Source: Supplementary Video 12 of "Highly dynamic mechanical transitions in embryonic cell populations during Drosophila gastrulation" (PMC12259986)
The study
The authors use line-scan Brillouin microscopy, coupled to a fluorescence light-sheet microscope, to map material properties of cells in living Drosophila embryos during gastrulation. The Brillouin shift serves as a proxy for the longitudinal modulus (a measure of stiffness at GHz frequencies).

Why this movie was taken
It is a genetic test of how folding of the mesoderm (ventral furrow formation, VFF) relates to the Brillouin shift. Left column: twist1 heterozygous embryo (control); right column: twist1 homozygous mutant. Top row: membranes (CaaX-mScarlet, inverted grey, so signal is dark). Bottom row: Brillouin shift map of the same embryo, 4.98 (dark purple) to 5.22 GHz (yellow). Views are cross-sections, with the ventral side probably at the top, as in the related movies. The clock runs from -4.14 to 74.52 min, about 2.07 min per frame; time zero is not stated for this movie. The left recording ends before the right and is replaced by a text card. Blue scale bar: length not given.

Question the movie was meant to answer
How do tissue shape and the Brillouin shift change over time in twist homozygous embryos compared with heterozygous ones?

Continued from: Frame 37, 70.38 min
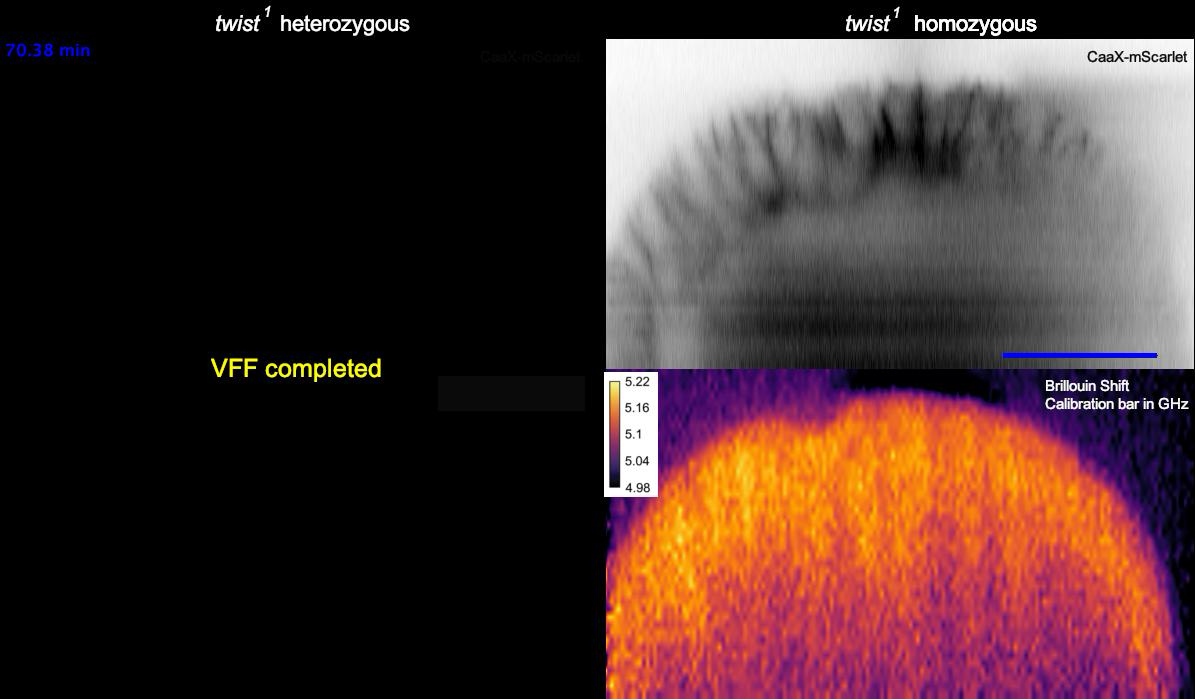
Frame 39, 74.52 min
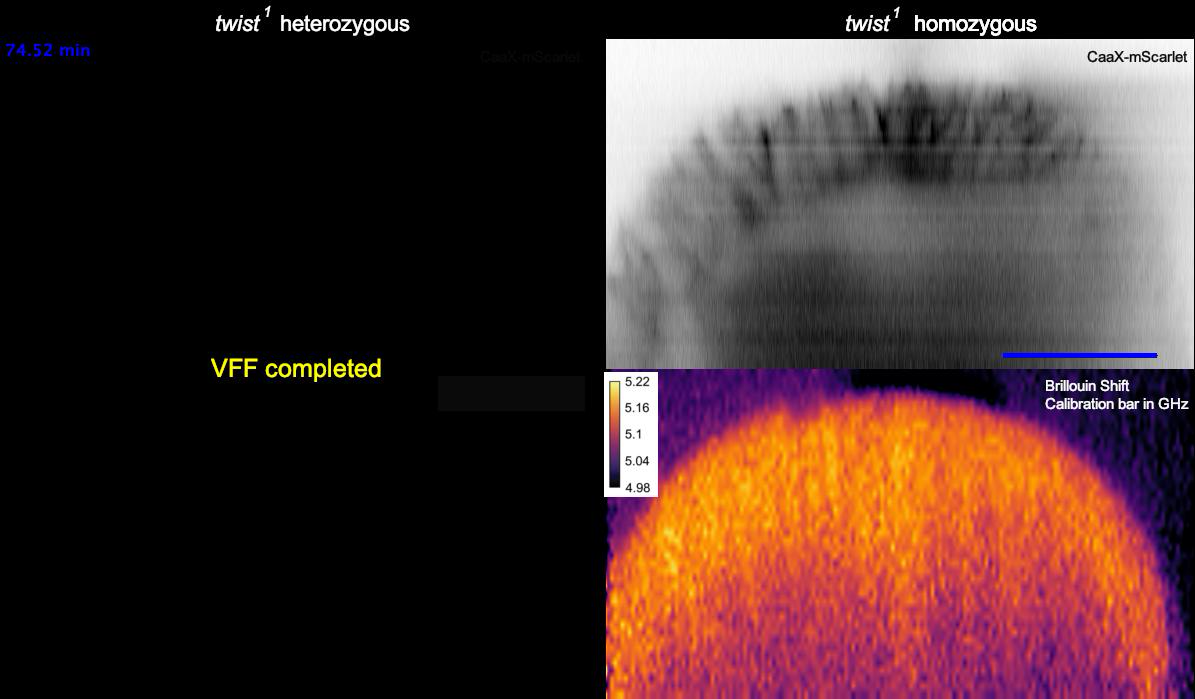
The homozygote's ventral sheet ends the movie still on the surface as a single layer, with its transient buckle relaxing. The dent left a shallow shoulder at 70 min, which smooths until the embryo's outline is nearly round, and the cells beneath it stand in fairly regular columns. The small basal convergence shifts away from the former dent and fades. This recovery fits passive buckling under forces from surrounding tissue better than sustained apical constriction, though myosin is not labelled. The other focus remains a blurred column within the fixed strip of stronger fluorescence, and its membranes are no more crowded than the optics could explain.

High Brillouin shift now spreads more evenly from the flank across the top of the embryo. The central deep shift has climbed by almost 0.02 GHz since 60 min, well above the frame-to-frame scatter, while the yolk and the opposite flank stay level. Without Twist, this embryo therefore lacks both the furrow and the heterozygote's focused rise beside a cleft, but its ventral cells can still change their shift late and without folding. One embryo per genotype cannot separate loss of the Twist programme from loss of folding.

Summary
Twist normally makes ventral cells constrict their apices persistently, so that the mesoderm folds inward. At -4.14 min both embryos are unfolded columnar sheets with a high-shift band at the basal ends of the cells, and both deepen until about 6 min. In the heterozygote, apices cluster by 16.56 min while the cells lengthen and bulge into the yolk. A notch at 18–21 min becomes a cleft by 27 min, and the packed apices then sink toward the yolk until about 37 min, consistent with cell shortening. From about 31 min the probable ectodermal margins close in from both sides, and the surface closes by 41–43 min. High Brillouin shift spreads toward the constricting apices, concentrates beside the cleft until about 29 min, then fades into a broad band.

The homozygote never forms a furrow. Its sheet becomes shallower, with two basal convergences from 31–33 min, possibly the borders of the uninternalised mesoderm. Between them a surface dent appears at 56–60 min, deepens to 64 min and largely relaxes by 74.52 min. Its basal band weakens, leaving high shift nearer the surface on one flank, and a late rise spreads over the top of the embryo. Neither myosin nor cell fate is labelled.

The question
Partly answered. The shape difference is clear: the heterozygote constricts at 16.56 min, is folding at 27 min and has closed by 47.61 min, while the homozygote's sheet remains outside through 74.52 min. The Brillouin difference is smaller. In the heterozygote, central cells gain about 0.01 GHz between 17 and 27 min while the flanks fall, then lose more than that by 40 min. Over the same period the homozygote's deep band only declines and no focused rise appears. Its off-centre patch lies on the side that was highest from the first frame, so it is weak evidence for a mesodermal rise. Later, from 60 to 74.52 min, its central cells gain almost 0.02 GHz without a fold, so elevated shift needs neither Twist nor a furrow. With one embryo per genotype, the movie links the focused, early rise to normal folding but cannot separate loss of Twist from loss of shape change. Shift is also not stiffness alone.

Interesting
First, dense membranes and high shift coincide only while the heterozygote folds. Membrane signal and shift correlate at about 0.5–0.6 from 17 to 37 min, but near zero after closure and not in the homozygote. The later dense mass, probably ectodermal margin, has no matching peak. Something specific to the folding mesoderm may therefore matter more than packing; the study's authors propose microtubule reorganisation with cell elongation. I am moderately sure; registered Brillouin and microtubule imaging in twist mutants would test it.

Second, the homozygote's late central rise is larger than the heterozygote's folding rise, yet comes without a furrow. Organelles, cytoskeleton or cell flow through the plane may be responsible. I am moderately sure of the rise, less of its cause; repeating it in several mutants with nuclei, lipid droplets and microtubules labelled would test it.

Third, the homozygote's two basal convergences resemble the margins that flank the heterozygote's mesoderm, and its dent forms between them. Ectoderm still moves ventrally in snail twist double mutants without a furrow (PMC4846315), so it may press on the stranded tissue and buckle it. My confidence is low, because cells may flow through the plane and fate is unmarked; a mesoderm marker with blocked ectodermal movement would test it.

